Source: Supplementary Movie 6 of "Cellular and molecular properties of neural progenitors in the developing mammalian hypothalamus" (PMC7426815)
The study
The authors ask which cells act as neural progenitors in the embryonic mouse and fetal human hypothalamus and how they behave, using cell labelling, live imaging of cultured brain slices, lineage tracing and single-cell RNA sequencing.

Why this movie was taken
It follows cells in the mantle zone, the tissue outside the ventricular zone that lines the third ventricle. It is most likely a wild-type CD-1 mouse slice (E12.5, cut at 300 µm); the text cites Movies 5 and 6 together for human and mouse, so the species is not fully certain. A CMV-GFP adenovirus was injected at the ventricle surface to label scattered cells green; GFP fills the cell and shows its shape, not its type. Recording began about 24 h after infection. Frames are maximum-intensity projections of confocal stacks in a single panel. The printed clock is h:min, from 00:00 to 04:15, about 15 min per frame. No scale bar is visible, and the orientation of the ventricle is not stated.

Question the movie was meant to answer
What do individual labelled cells in the mantle zone do over several hours, in shape, position and number?

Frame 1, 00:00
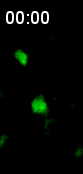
The embryonic hypothalamus builds its neurons from progenitors lining the third ventricle. In the developing brain generally, radial glia there divide at the ventricle surface, and their daughters move out into the mantle zone, where most become neurons, although some tissues also keep progenitors that divide away from the ventricle. The experiment asks which of these behaviours mantle cells show here: migrating, extending processes, or dividing. Because adenovirus delivered at the ventricle surface labels only scattered cells, each GFP-filled cell can be followed alone; the label reports shape, not identity, and these cells were probably infected at or near the ventricle about a day ago, or reached by virus that spread into the slice.

At the start, the labelled cells sit well apart among unlabelled neighbours. The largest and brightest has a broad, angular soma tapering at one end, with a faint, patchy process trailing from the opposite side, so it is still attached to or exploring the surrounding tissue rather than fully rounded. A second bright cell is smaller and wedge-shaped, with no clear process, and two dimmer cells lie at the margins. A broad soma with a thin process would fit a migrating young neuron or a basal progenitor; one frame cannot separate these, nor show whether any cell will divide.

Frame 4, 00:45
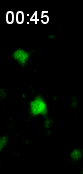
The mantle cells are remodelling their outlines while largely holding position, and none has divided. The smaller wedge-shaped cell changes most: its narrow body broadens over 45 minutes, pushing out a side corner by 00:30 that has mostly drawn back by 00:45, while its lower tip becomes faint and thin. Changes this quick probably reflect actomyosin contraction and short-lived protrusions, as a cell probes its surroundings or starts to round. Its GFP also dims, perhaps because the cell has turned or shifted in depth, so the broadening need not mean growth.

The dim cell at the lower right margin shifts slightly inward and goes from elongated to nearly round. Rounding can precede mitosis, but a retracted process or a cell body coming fully into view would look similar. The largest cell stays in place with its patchy process still present, so it shows no sustained migration so far.

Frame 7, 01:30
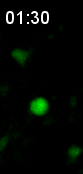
The largest mantle cell has probably entered mitosis. At 01:00 it is still drawn out, its soma tapering at one end and running into a short, thick process at the other; by 01:15 it has become a smooth sphere, and it holds that shape in place at 01:30. In dividing cells generally, mitotic entry loosens adhesions, while a contracting actomyosin cortex and rising internal pressure round the cell to make room for the spindle. The cell has neither shrunk nor blebbed, which argues against apoptosis, but GFP does not show chromosomes, so only division would settle it. A faint patch persists where the process lay, perhaps a thinned remnant still linked to the soma.

The lower right cell shows that rounding alone is weak evidence: nearly round through 01:15, it is angular again by 01:30, with a faint extension and no division. The wedge-shaped cell keeps dimming and stays triangular, with a faint side protrusion.

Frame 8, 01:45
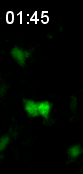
The largest mantle cell is dividing, so its rounding was mitotic. Within one 15-minute interval, after appearing spherical at 01:15 and 01:30, it has become two lobes of similar size meeting at a notched waist. In animal cells generally, a RhoA-driven actomyosin ring pinches the cell between the separating chromosome sets. Here the waist is still about two thirds as wide as the lobes and filled with GFP, so either the furrow has not finished closing or the two new cells are pressed together and overlap in projection.

Both daughters already look angular, so they are probably losing mitotic rounding and re-adhering. One points a corner outward, while the other tapers toward the faint patch where the mother's process lay, perhaps inheriting a remnant or regrowing along it. That daughter is brighter, but thickness or depth could explain this, so it does not show unequal fate. Division within the mantle means this cell was still a progenitor, away from the ventricle surface; its daughters' identities remain unknown. The neighbouring cells show only minor outline changes.

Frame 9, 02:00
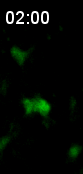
The two daughters are leaving mitotic shape and spreading against each other, as cells generally do when cortical tension falls and adhesions re-form after division. The dimmer daughter has narrowed into a bar lying across the division axis, with a corner at each end, while the brighter one has broadened and its outer edge has become smoothly curved. The pair's dimming is shared by every labelled cell in this frame, so it says little about thinning of the daughters themselves.

The notched waist has been replaced by a broad, dimmer zone of GFP between them. Probably the daughters have pressed together or overlap in projection, perhaps still joined by a bridge; furrow regression, in which the two would merge again, is less likely given two distinct lobes whose centres have moved slightly apart. The faint process beneath the brighter daughter persists, now more strand-like, consistent with inheritance or regrowth.

The wedge-shaped cell's side protrusion has become a thinner, tapering arm; the lower right cell is little changed.

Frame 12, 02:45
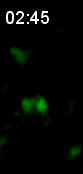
The two daughters are resolving into separate cell bodies, side by side where their mother divided. By 02:15 a darker cleft has opened in the broad GFP zone between them, and it persists while the dimmer daughter changes from an angular bar to a compact, rounded soma by 02:45. This weakens the case for furrow regression. Faint GFP still arches across one side of the cleft, so a cytoplasmic bridge, thin overlapping lamellae or, less likely, a shared cytoplasm remains possible.

The brighter daughter tapers into the faint process, which is clearest at 02:30 and favours a real connection to the soma. Faint patches lie beside the dimmer daughter at 02:30 and shrink to one small spot at 02:45. They line up with a faint process that the dim cell at the other margin points toward the pair at 02:15, so they may be the tip of that neighbour's process rather than a protrusion of the daughter. Neither daughter has migrated away.

The wedge-shaped cell keeps its side arm; the arm looks shorter at 02:45, but all the labelled cells are dimmer in that frame, so retraction is not shown. The lower right cell has lengthened, with a faint tapering tail.

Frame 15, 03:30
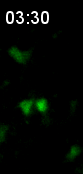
The two daughters now stand as separate cell bodies, and the dimmer one is building a new, polarised shape. The GFP in the gap between them, still more than half as bright as the dimmer daughter at 03:00, falls to about a third by 03:30, some of which is blur from the two bright somata; furrow regression is now very unlikely. Their cytoplasmic bridge has probably thinned or been cut. In mouse cortical stem cells the bridge's microtubules last roughly 50 minutes to an hour after the midbody forms (PMC9603694), so separation by now would be unsurprising, though a fine midbody link could remain below detection here.

The dimmer daughter stays rounded through 03:15, then becomes triangular by 03:30, with one corner pointing away from its sister and another tapering downward. A thin, faint strand lies below that taper at 03:15 and ends in a brighter spot at 03:30, so it may be sending out its own process, probably by actin-driven protrusion. The brighter daughter stays compact above its faint process. Neither has migrated far, and shape cannot reveal fate.

The wedge-shaped cell still carries its side arm, now thicker at the base, and its soma has lengthened, which fits steady reshaping more than a protrusion put out and withdrawn.

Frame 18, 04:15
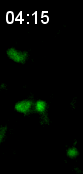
The two daughters stay beside each other to the end, about two and a half hours after division, and now differ in shape. The dimmer one reorganises from a triangle at 03:45 into a smooth ellipsoid by 04:00, its long axis pointing away from its sister. Its outer end advances slightly while its inner side barely moves, and neighbouring cells shift the same way, so this is elongation plus slice drift rather than migration. The strand below it lasts through 04:00 and only a short spur shows at 04:15; because faint signal drops across that whole last frame, the strand may have been withdrawn or simply fallen below detection. The brighter sister stays compact above its faint process, which remains visible even then, and its outline is now clearly smaller than the elongated daughter's. Unequal inheritance of the mother's process could underlie the difference, as could rotation or depth; it does not establish different fates.

The wedge-shaped cell has become a curved, elongated body, its former arm now a broad shoulder. The lower right cell has withdrawn its tail and rounded again, with a faint strand opposite, but has not divided. The movie therefore shows one mantle progenitor dividing, while its labelled neighbours remodel without sustained migration.

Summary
Neural progenitors in the developing hypothalamus can add cells by dividing away from the ventricle, and this movie catches one doing so in the mantle zone. From 00:00 to 01:00 the largest labelled cell holds its place, tapered and with a faint process. By 01:15 it has rounded into a sphere, as cells generally do when cortical tension rises for mitosis. It is two-lobed by 01:45, and the daughters then spread against each other by 02:00. A cleft separates them from 02:15, and the GFP linking them fades between 03:00 and 03:45, so cytokinesis is probably finished or nearly so. Their centres move from about 0.6 to 0.9 of a mother-cell diameter apart. They end side by side but unlike in shape: one is elongated, the other smaller and compact above a persistent faint process. Meanwhile the wedge-shaped neighbour grows a side arm and keeps it while its soma becomes long and curved, and the lower right cell alternates between round and drawn-out shapes. These neighbours neither divide nor clearly migrate.

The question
The movie answers this clearly for number, and partly for shape and position. One labelled mantle cell becomes two, shown by the sphere at 01:30, the paired lobes at 02:00 and the separating bodies at 02:45 and 04:15. Labelled cells remodel repeatedly, and the lower right cell shows that rounding alone does not predict division. No cell shows sustained migration, although slice drift and projection could hide small or depth-wise movement. Brightness varies between frames, so the brief loss of a faint process cannot be read as retraction. With one division among a few cells over 4 h 15 min, the movie shows that mantle division occurs, not how often. GFP cannot identify the progenitor type or the daughters' fates, and the ventricle's direction is not stated.

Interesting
First, the mother's soma shifts by less than a tenth of its diameter between 00:00 and 01:30, so it divides without a visible preceding jump, and its daughters separate roughly across the line of its process. Cortical outer radial glia move the soma rapidly along the basal process before mitosis (PMC7467727), so this may be a different progenitor type or mode, although a jump before recording began would be missed. Confidence is moderate for the missing jump and low for cell type; faster volumetric imaging, then SOX2, HOPX and ASCL1 staining, would test it.

Second, a faint process region survives mitosis and stays below one daughter. In human forebrain, radial glia keep their basal fibre through division and the self-renewed radial glial daughter inherits it, whereas neuroepithelial cells retract theirs and both daughters regrow one (PMC5290330). This daughter may likewise inherit the process, perhaps keeping progenitor features. Confidence is moderate for association and low for inheritance or fate; membrane-targeted GFP and staining of the tracked pair for SOX2 and neuronal markers would test it.

Third, faint GFP links the daughters for over an hour after furrowing. This may be a lingering cytoplasmic bridge, but the linking zone at first spans much of the cells' width, far broader than a mature midbody bridge, so overlapping lamellae or close apposition are more likely for much of that time. Confidence in delayed separation is low; midbody labelling, or photobleaching one daughter and watching its sister for GFP loss, would separate these.

